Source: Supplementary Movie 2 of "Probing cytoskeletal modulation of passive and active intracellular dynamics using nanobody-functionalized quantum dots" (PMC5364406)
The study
The authors deliver fluorescent quantum dots (QDs) into cultured COS-7 cells by electroporation and track single particles, to ask how the cytoskeleton affects passive and motor-driven movement inside cells.

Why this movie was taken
It belongs to the part on passive motion of non-functionalized QDs (streptavidin-coated, Stokes radius about 14 nm, not targeted to motors). It is a widefield stream recording with an sCMOS camera, 2.4 ms exposure, 288 ms in total, played 42x slowed down. Both panels show the same recording. Top: original 2.4 ms frames. Bottom: all original frames averaged within 100 ms intervals, equivalent to 10 frames per second, so each averaged image covers about 42 top frames. Contrast appears inverted: QD signal is dark on grey. The clock in the top panel is in ms; scale bar 2 µm. No drug is mentioned for this movie; the caption does not say whether another fluorescent marker was expressed, and no cell outline is marked.

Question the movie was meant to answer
What QD movement can be seen in the same recording at each of the two effective acquisition speeds?

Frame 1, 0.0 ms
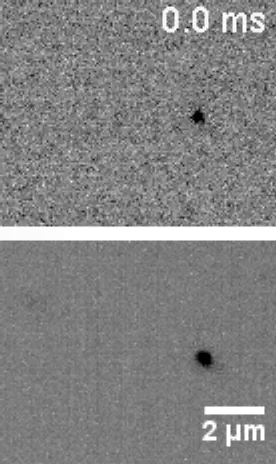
The system is the cytoplasm of a living COS-7 cell, a crowded fluid threaded by actin filaments, microtubules, intermediate filaments and membranes. Electroporation has placed streptavidin-coated quantum dots (QDs) in it as passive probes about 14 nm in radius, roughly the size of a ribosome. With no motor targeting, a QD should move by thermal collisions, slowed by crowding, and it may be trapped if the actin meshwork or some other structure holds it. From its size, a free QD in a watery cytosol should diffuse at around 10 µm²/s, covering roughly 0.3 µm in one 2.4 ms exposure but about 2 µm in 100 ms. The recording therefore tests whether slow sampling misses a mobile population.

At the start, one QD stands out, compact in the single exposure. It remains compact in the 100 ms average, centred only about 0.2 µm from its instantaneous position, so it stays local throughout that window and is probably confined or bound; an endosome or the cell surface could also hold it. The average also contains a very faint smudge several micrometres away with no clear counterpart in the exposure. This could be a fast QD whose light is spread along its path, or one out of focus; a single exposure cannot decide.

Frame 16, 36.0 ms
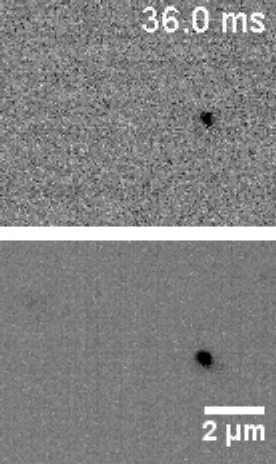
The dominant QD jiggles and shifts by about 0.3 µm over 36 ms, so it is not rigidly fixed, which weakens the earlier "bound" reading. Most of the displacement comes in small, uneven steps, with a slight reversal near 24 ms. The net rate would be about 8 µm/s, well above the roughly 1 µm/s typical of kinesin or dynein cargo, so thermal motion is more likely than transport. Its steps from one exposure to the next correspond to a diffusion coefficient of about 0.2 µm²/s, although this is one short track. A free QD at 10 µm²/s would move some fifty times faster by that measure and would typically have travelled over 1 µm, so this one is probably slowed by crowding, transient binding or a flexible tether.

Its signal roughly doubles within the first 10 ms, then flickers and is a little lower by 36 ms, perhaps through QD blinking or axial movement. The average is still the same 100 ms window, reducing the wandering to one compact, slightly elongated spot. No fast second QD is clear in the exposures, so the faint distant smudge remains unexplained.

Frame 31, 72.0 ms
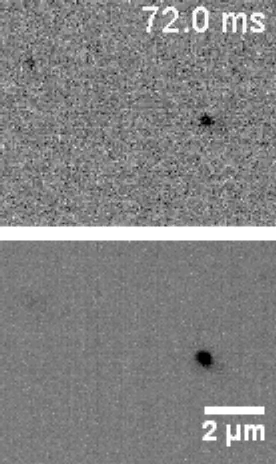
The cytoplasm now reveals a second, much more mobile QD, which probably explains the faint distant smudge in the average. It is visible from about 43 to 58 ms, is lost from 60 to 70 ms, and reappears weakly at 72 ms, each time near the smudge. It shifts by about 0.6 µm between 43 and 48 ms, a displacement that fits nearly free diffusion at around 10 µm²/s, although one is weak evidence. It then lingers until 52.8 ms and moves on in steps of about 0.3 to 0.4 µm, staying within about 0.6 µm overall, so crowding or local barriers may hold it back. Its disappearance could be blinking or an excursion out of focus.

The dominant QD stays within about 0.2 µm and ends almost where it began, so it does not keep spreading as a slowly diffusing particle would; a loose tether or small confining pocket is more likely. Its signal is strong until about 53 ms, fades by 67 ms and partly recovers. Faint signal about 0.6 µm away, matched by a trace in the average, may be a third QD.

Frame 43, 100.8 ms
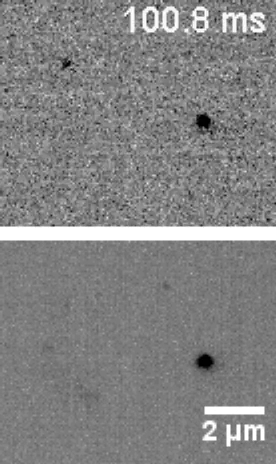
The mobile QD now leaves the small region it had occupied, moving about 1.2 µm in 28.8 ms. It lingers until 76.8 ms, shifts about 0.3 µm by 81.6 ms, pauses, and is lost for only one exposure, at 91.2 ms. It is back at 93.6 ms about 0.2 µm from where it was last seen, so it is probably the same particle. At 96 ms it is slightly elongated as if moving during the exposure, and it then travels about 0.5 µm in 4.8 ms. Its net rate of about 40 µm/s is far beyond known kinesin or dynein speeds, and the displacement fits diffusion at roughly 10 µm²/s. The lasting barrier I suggested earlier now looks unlikely; random lingering or brief trapping would suffice.

The dominant QD remains within about 0.2 µm while its signal flickers, further supporting a tether or pocket. The average switched to a new window at 96 ms: this QD is still compact, but the old smudge has gone. Faint new traces lie micrometres away, perhaps from positions that mobile QDs have yet to visit. Slow sampling thus preserves the confined QD and nearly erases the mobile one.

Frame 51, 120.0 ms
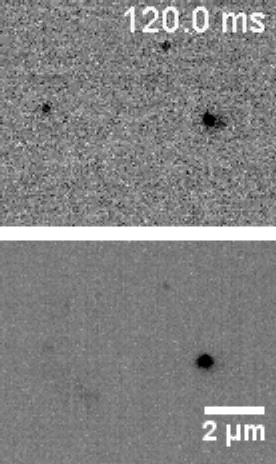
The cytoplasm now shows a third kind of behaviour beside the mobile and confined QDs. A QD several micrometres from the others is absent at 108 ms, clearly visible at 110.4 ms, and stays within about 0.1 µm until 120 ms. A free probe would typically move 0.6 µm in that time, so this one is probably bound or trapped. Appearing at near full strength between consecutive exposures, with no trail leading in, suggests blinking on, although a quick movement into focus is possible.

The mobile QD, if the same particle throughout, barely moves at first, then travels about 0.5 µm between 110.4 and 112.8 ms, and by 120 ms lies about 1.6 µm from its start. That is nearly twice the typical displacement for 10 µm²/s, but plausible as one random excursion. A likely reversal after 117.6 ms, where its signal is weakest before recovering by 120 ms, also suits three-dimensional diffusion.

The average's faint traces match the new QD and places the mobile one visited, supporting my earlier guess: brief visibility or rapid passage leaves little averaged signal. The dominant QD still shifts only about 0.2 µm.

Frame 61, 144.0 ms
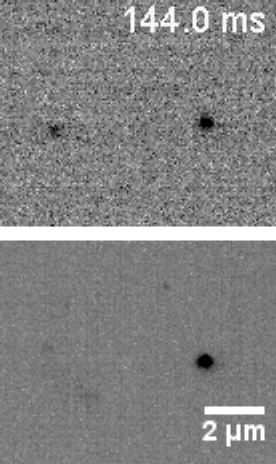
The mobile QD now alternates between lingering and moving. Assuming it is one particle, it stays within about 0.2 µm from 120 to 136.8 ms, where free diffusion at 10 µm²/s would typically carry it 0.8 µm, then covers about 0.7 µm in the next 7.2 ms. At 139.2 ms its signal is drawn out along its path, so it probably moved substantially within that single exposure. Eight exposures so close together would be very rare for a free probe, and similar pauses came earlier, so brief trapping by the cytoskeletal mesh, membranes or weak binding now looks more likely than chance lingering alone. Its escape continues obliquely onward from its path before the pause but zigzags sideways after 141.6 ms, as thermal motion would.

The third QD stays at its site through 122.4 ms, leaves a weak trace in place at 124.8 ms, and is then gone. With at least 12 ms of residence and no trail leading away, blinking off from a held position is the simpler reading, although defocus or release remains possible.

The dominant QD remains within about 0.2 µm. The averaged image is still the same window, in which even the mobile QD's pause leaves only a faint trace.

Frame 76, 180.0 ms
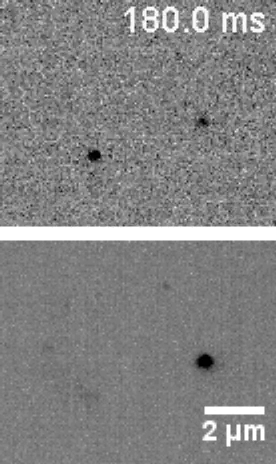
The mobile QD now roams in bursts. Assuming it is the same particle, it ends about 1.5 µm from its start after 36 ms, with steps of about 0.5 to 0.6 µm just after 148.8 and 156 ms among smaller ones, and clear changes of direction near 156 and 172.8 ms. Together its steps suggest roughly 8 to 10 µm²/s, close to free diffusion in watery cytosol. Changing direction within milliseconds is typical of thermal motion rather than a motor following a filament. From 158.4 to 168 ms it keeps within about 0.25 µm, where a free probe would typically travel 0.6 µm, but so short a quiet stretch among many steps adds little support for trapping.

Its signal is weak and often diffuse until 172.8 ms, then strong and compact at 180 ms. It probably drifted back into focus and moved little during that exposure, although blinking could contribute.

The dominant QD stays within about 0.2 µm and dims by 180 ms, still as expected of a tether or pocket. The unchanged average shows only a faint patch where the mobile QD now lies, perhaps including this visit: 100 ms sampling nearly erases a probe that is plain in a single exposure.

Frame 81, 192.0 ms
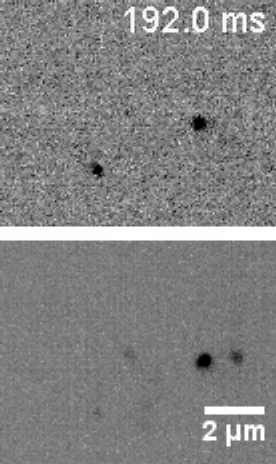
The mobile QD now moves more slowly, but stays visible throughout the interval. It ends about 0.5 µm from its start after 12 ms, in sampled steps of roughly 0.1 to 0.3 µm. Together these suggest around 4 µm²/s, below the earlier 10 µm²/s, although five steps cannot separate local crowding or weak binding from chance. It is not held rigidly: at 182.4 ms its signal is drawn out within one exposure, and after 184.8 ms it drifts away from its resting place.

The dominant QD regains strong signal while staying within about 0.15 µm, so its dimming was reversible and not a departure, consistent with blinking or small axial movements in a tether or pocket.

The average has switched to a new window. The confined QD is again compact, whereas only a faint trace marks the mobile QD's present position. A stronger patch about 1.1 µm from the confined QD has no counterpart in the exposures yet; probably a QD will linger there later in this window.

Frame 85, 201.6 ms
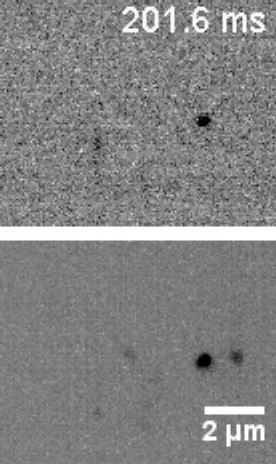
The mobile QD pauses, then suddenly breaks away. From 192 to 199.2 ms it stays within about 0.15 µm, where free diffusion at 10 µm²/s would typically carry it 0.5 µm, so it was probably held briefly by crowding or weak binding. In the 199.2 ms exposure its signal already has a tail toward the direction it takes next, suggesting that it was escaping then. By 201.6 ms the compact spot is gone, leaving a faint, drawn-out trace centred about 0.9 µm away. If this is the same QD, its light is smeared along a fast path, perhaps with some defocus; even 2.4 ms cannot freeze such motion. That step is large for 10 µm²/s, but measured from the tail it is nearer 0.5 µm, which is plausible.

The dominant QD shifts only about 0.2 µm, still confined. A dim speck, marginal at 192 ms and clearer at 199.2 ms, matches another averaged trace. It lies more than 2 µm from the mobile QD, so it is probably a separate, dim QD. The stronger averaged patch beside the confined QD still has no clear counterpart.

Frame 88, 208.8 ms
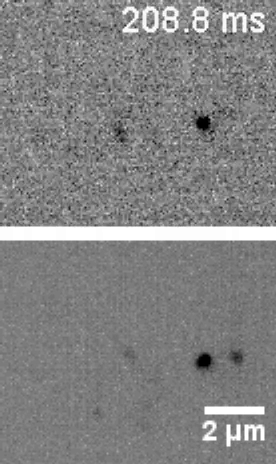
The mobile QD keeps diffusing after its escape, alternating near-standstill with fast displacement. At 204 ms it is compact again, within about 0.1 µm of the faint 201.6 ms trace, which supports that trace being the same particle. It then jumps roughly 0.7 µm by 206.4 ms, and its signal in that exposure is drawn out back toward its starting place, tying the two positions together as one fast path. By 208.8 ms it has moved only another 0.25 µm or so, still elongated. The net 0.9 µm in 7.2 ms is above the typical 0.5 µm for 10 µm²/s but plausible by chance, and so uneven a sequence of steps needs no motor or trap.

It is now within about 0.8 µm of the faint averaged trace where a dim speck was seen at 199.2 ms, so the two could soon be confused; that speck was already there when the mobile QD was micrometres away. The dominant QD shifts under 0.1 µm; its one-exposure dimming at 206.4 ms is probably blinking. The stronger averaged patch beside it still has no clear counterpart.

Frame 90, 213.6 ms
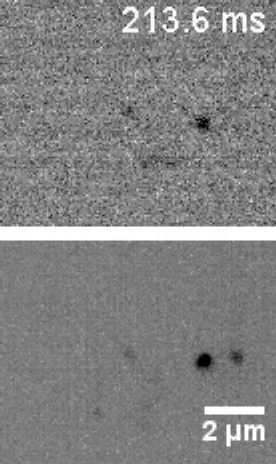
The cytoplasm now shows a dim, held QD and a fast one at once. A faint signal at 211.2 ms, clearer at 213.6 ms, lies about 0.75 µm from the mobile QD's last position, but on the averaged trace where a speck appeared at 192 and 199.2 ms, when the mobile QD was over 2 µm away. It is therefore probably that separate dim QD, still at its site, and not the mobile one arriving.

The only other mobile signal at 211.2 ms is about 1.3 µm from the 208.8 ms position. That is some four times the typical 0.3 µm for 10 µm²/s, too long to credit readily to one step, so a second mobile QD probably came into focus or blinked on as the first was lost. My assumption of one continuous mobile particle is therefore weaker, although no exposure shows two mobile QDs together. By 213.6 ms the signal is a dim streak nearly 1 µm long, extending from its previous position. It probably diffused quickly during that exposure, although row noise makes the length uncertain, and such blurring would leave almost nothing in the average.

The dominant QD stays within about 0.1 µm, strong and then dimmer, consistent with blinking in its tether or pocket.

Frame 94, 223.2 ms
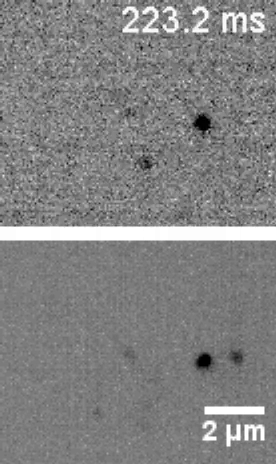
The cytoplasm now holds QDs in very different states only a micrometre or two apart. The roaming QD reappears as a compact spot near the middle of its earlier streak, supporting that streak as a real path, then makes steps of about 0.75, 0.5 and 0.4 µm. Each exceeds the typical 0.3 µm for 10 µm²/s in 2.4 ms, so this QD may diffuse faster than that, but reversals leave its net displacement near 0.5 µm in 7.2 ms, typical of free diffusion and not directed transport. Imprecise centring of its blurred signal may inflate the steps.

The dim QD stays within about 0.2 µm and is detectable in every exposure for 9.6 ms, always on its faint averaged trace. With the roaming QD visible at the same time, the two are clearly separate particles, one nearly free and one probably held.

The dominant QD brightens while moving only about 0.1 µm. The unchanged average scarcely marks the roaming QD's path.

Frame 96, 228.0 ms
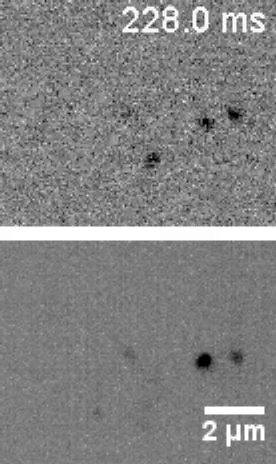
The cytoplasm now reveals the QD that my 192 ms note predicted. A faint signal at 225.6 ms becomes a clear, slightly elongated spot at 228 ms, about 1 µm from the dominant QD and within about 0.1 µm of the stronger averaged patch. Because it strengthens in place, it probably blinked on late in the earlier exposure or moved into focus. Its stronger averaged mark suggests it will stay near here, held more firmly than the roaming QD.

The dominant QD dims sharply at the same moment but stays within about 0.15 µm. A particle leaving it would have needed to cross 1 µm in a few milliseconds, and the faint signal came before the dimming, so independent blinking is more likely than a split.

The roaming QD hardly moves, then steps about 0.25 µm, ordinary for free diffusion near 10 µm²/s. The dim QD remains faintly detectable near its averaged trace, supporting separate, held particles over roughly 15 ms.

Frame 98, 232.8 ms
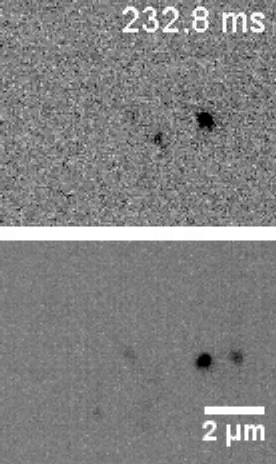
The QD that had just appeared beside the dominant one is undetectable by 230.4 ms and stays so at 232.8 ms, so it has not yet shown the lasting residence I predicted. It may have blinked off, left focus or escaped. Its fairly strong averaged patch would be hard to build from so brief an appearance, so it probably returns later in this window.

The dominant QD brightens strongly as its neighbour vanishes, reversing the exchange at 228 ms. That symmetry makes one particle hopping between sites worth considering, but two rapid 1 µm hops with no connecting streak, by a QD otherwise confined within about 0.1 µm, are unlikely; coincident blinking remains the simpler reading.

The roaming QD steps about 0.65 µm, then only 0.2 µm. In both later exposures its weak signal is drawn out, so it was probably still diffusing. The net 0.7 µm in 4.8 ms is somewhat long for 10 µm²/s, but plausible by chance.

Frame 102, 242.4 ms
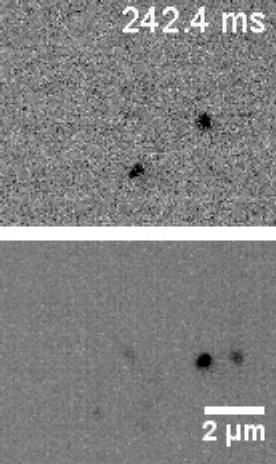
The cytoplasm's mobile QD population again shows how hard it is to follow one probe: a QD seems to travel 1.3 µm in 9.6 ms, mostly in one step. The roaming QD hardly moves by 235.2 ms, then becomes a weak, diffuse signal about 0.45 µm away at 237.6 ms, probably through defocus or rapid motion. By 240 ms a clearer spot lies about 1.1 µm further on. That step is over three times the typical 0.3 µm for 10 µm²/s, too long to credit readily to chance. A second QD entering focus or blinking on is more likely, unless diffusion is locally faster or the weak spot is poorly centred. The new spot then shifts only about 0.2 µm, but its elongated shape at 242.4 ms suggests movement during the exposure.

The dominant QD stays within about 0.1 µm while dimming, still confined. Its neighbour remains absent, so its predicted return is unconfirmed. The average barely marks the mobile QD's present site.

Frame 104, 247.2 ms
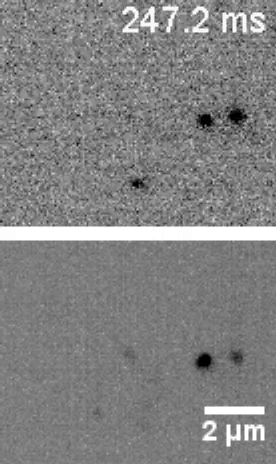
The QD beside the dominant one now returns, as predicted: it is partly lit at 244.8 ms and strong by 247.2 ms, again within about 0.1 µm of its averaged patch. A free probe would typically have wandered 0.9 µm in the roughly 19 ms since 228 ms, so this QD was probably held there and blinked off, although axial excursions or a different QD arriving remain possible. The dominant QD stays bright and shifts under 0.1 µm throughout, so the single hopping particle I considered at 232.8 ms can be set aside: these are two separate QDs about 1.1 µm apart.

The mobile QD moves about 0.4 µm in 4.8 ms, just what 10 µm²/s predicts. Its signal is weak and drawn out at 244.8 ms and more compact afterwards, so it probably moved quickly within that exposure. The dim QD seen since 213.6 ms is still detectable on its averaged trace, clearest at 244.8 ms, so it too behaves as a held particle over some 30 ms.

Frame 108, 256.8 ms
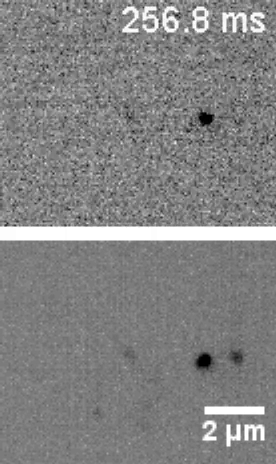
The neighbour QD now shows the sustained residence that its averaged patch implied. It stays within about 0.1 µm from 247.2 to 254.4 ms, where a free probe would typically cover 0.5 µm, so a tether or pocket probably holds it, as with the dominant QD. Its signal stays nearly constant until 254.4 ms and is undetectable one exposure later, at 256.8 ms, with no trail leading away. So abrupt a loss favours blinking over escape, though an axial excursion remains possible. The dominant QD dims briefly at 249.6 ms but also stays within about 0.1 µm. Their signals do not change in step, as expected of two independently blinking particles.

The mobile QD moves about 0.3 µm, then roughly 0.1 µm while fading, and is lost by 254.4 ms. That stepwise fade suggests drift out of focus, though blinking could do the same. The dim QD remains faintly detectable on its averaged trace throughout, further supporting a third held particle.

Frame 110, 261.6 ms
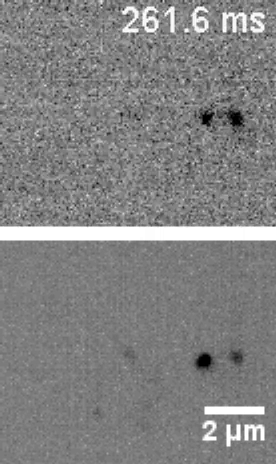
The neighbour QD returns to its site within about 5 ms of being undetectable, which strengthens the case for a held particle that blinks. It is barely visible at 259.2 ms and strong by 261.6 ms, roughly 0.1 µm from its averaged patch. The weak intermediate signal suggests that it switched on late in that exposure, though a small axial movement back into focus would look similar. Its slightly broad, irregular spot may reflect jiggling in a tether or pocket, but noise could also produce this.

The dominant QD dims as its neighbour brightens, resembling the exchange at 228 ms, yet stays within about 0.1 µm. Both were bright at 247.2 ms and both are visible now, so independent blinking still explains this best.

The mobile QD remains undetected, probably out of focus or dark. The dim QD stays weak but detectable at its site, as it has through most exposures since 213.6 ms, so a third held particle there is now fairly well supported.

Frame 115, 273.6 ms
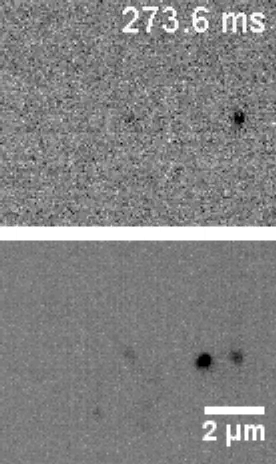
The dominant QD goes fully dark for the first time, and stays dark. It is compact and clearly visible at 264 ms, then undetectable in all four exposures from 266.4 to 273.6 ms. Such a sudden loss, with no trail or displaced spot, suits blinking better than escape, although axial movement or photobleaching remains possible. Complete loss of signal also suggests a single QD; several sharing an endosome would seldom darken together.

The neighbour QD stays visible throughout, keeping within about 0.15 µm over 12 ms, where a free probe would typically cover 0.7 µm. That strengthens the case for a tether or pocket, and its steady signal shows that the two QDs do not simply alternate.

The dim QD recurs at its averaged trace, notably at 264, 271.2 and 273.6 ms, but is missing at 268.8 ms, so it too appears to blink in place. The mobile QD remains undetected. The average still shows the dominant QD strongly, hiding its dark period.

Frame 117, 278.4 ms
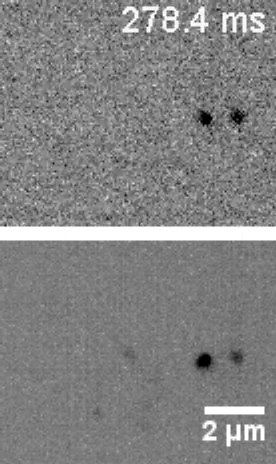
The dominant QD switches back on, so photobleaching is ruled out as the cause of its dark period and blinking is the likeliest explanation. After at least four exposures without detectable signal, it leaves a faint trace at its site at 276 ms and is strong and compact by 278.4 ms, within about 0.1 µm of its averaged position. A free probe would typically have wandered about 0.75 µm since it was last seen at 264 ms, so its tether or pocket probably held it throughout. The weak intermediate signal fits switching on late in that exposure, although a small axial return into focus would look similar.

The neighbour QD stays lit and shifts under 0.1 µm, so both held QDs are now bright together, again as expected of independent blinkers. The dim QD suspected elsewhere is at most marginal at 276 ms and not clear afterwards, and the mobile QD remains undetected.

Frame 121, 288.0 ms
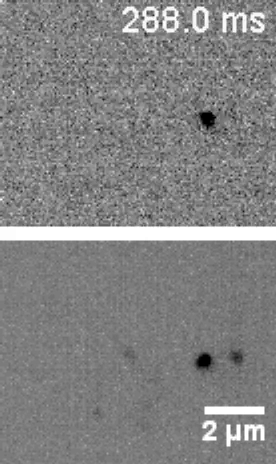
The neighbour QD fades at its site as the recording ends: strong at 280.8 ms, faint at 283.2 ms, then undetectable. It moves under 0.1 µm while visible and leaves no clear escape trail. Switching off partway through an exposure is likely, though axial movement is possible and any return falls beyond the movie. The dominant QD stays bright and within about 0.1 µm, so its tether or pocket still holds.

A weak signal appears at 283.2 ms about 2.5 µm from the dominant QD, shifts about 0.1 µm and is lost by 288 ms. It lies within about 0.1 µm of where the dim QD was seen at 273.6 ms, so it is probably that held, blinking QD, having shifted slightly, although a returning mobile one cannot be excluded.

Overall, 2.4 ms sampling exposes QDs moving at rates near free diffusion, plus brief pauses and blinking. The 100 ms average mainly keeps the confined QDs, so slow sampling alone would make the cytoplasm seem far more restrictive.

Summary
The COS-7 cytoplasm is a watery fluid crossed by cytoskeleton and membranes, where an untargeted 14 nm QD moves by thermal collisions unless something holds it. The dominant QD stayed within about 0.4 µm for all 288 ms. It jiggled at about 0.2 µm²/s over a few milliseconds, but its spread then levelled off near 0.2 µm, as expected of a tether or pocket. It went dark at 266.4–273.6 ms and returned at its site, as a held, blinking particle would.

Mobile signals came and went from about 43 to 252 ms. They reversed direction (156, 172.8 ms), paused (120–136.8, 192–199.2 ms) and broke away in steps up to about 0.8 µm. Their rates ran from about 1–2 µm²/s in pauses, through 8–10 µm²/s (144–180 ms), to perhaps 15–20 µm²/s (211–238 ms), near free diffusion and unlike motor transport. Jumps of 1.1–1.3 µm in one exposure (208.8–211.2, 237.6–240 ms) suggest that the "single" track joins several particles, although no exposure shows two mobile QDs together. Another QD appeared at 110.4 ms, stayed in place and was gone after 124.8 ms. A neighbour about 1.1 µm from the dominant QD lit up near 228, 244.8–254.4 and 259.2–283.2 ms, always at the same site. A dim QD, first seen near 192–199 ms and lit in most exposures from 213.6 ms, also stayed near one place.

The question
At 2.4 ms, the recording shows confined QDs and fast, irregular mobile ones. In the 100 ms averages (switching at 96 and 192 ms), the dominant QD stays compact and its neighbour leaves a moderate patch, but mobile QDs leave faint smudges or nothing. The 144.0 ms frame shows a mobile QD almost missing from the average, and at 213.6 ms one smears into a streak even in a single exposure. At 247.2 ms, the two held QDs match averaged spots while the mobile one barely does.

The movie answers the visual question clearly. It only partly measures motion: there are few QDs, blinking and defocus interrupt tracks, and brief visibility also weakens averaged signal. A companion recording at the same exposure (Supplementary Movie 1) likewise shows a fast QD wandering micrometres while a slow one stays put.

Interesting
Held and nearly free QDs coexist within micrometres (223.2, 247.2 ms). The cytoplasm may contain small traps in an otherwise permissive fluid. I am confident that the two behaviours differ, but not about what holds the QDs; endosomes or surface binding are possible. In other cells, the surface coating strongly changes how many QDs are mobile (PMC5940692), so sticking is a real alternative. Endosome and membrane markers, then latrunculin or nocodazole, would help discriminate.

Mobile QDs pause and then escape (120–144, 192–201.6 ms). This could mean transient caging by actin or weak, nonspecific sticking. The longer pause would be very rare for a free probe, so confidence that something held it is moderate, but linking errors remain possible and the cause is unknown. Many longer tracks could be compared with simulated Brownian motion, using QDs with non-sticky coatings and actin disruption.

Mobile QDs fade and vanish (57.6–72, 249.6–254.4 ms). This may report axial diffusion through the cell's thickness, or blinking; some could even be outside the cell, as no outline is marked. Confidence is low. Three-dimensional tracking with non-blinking particles and a membrane label would test this.

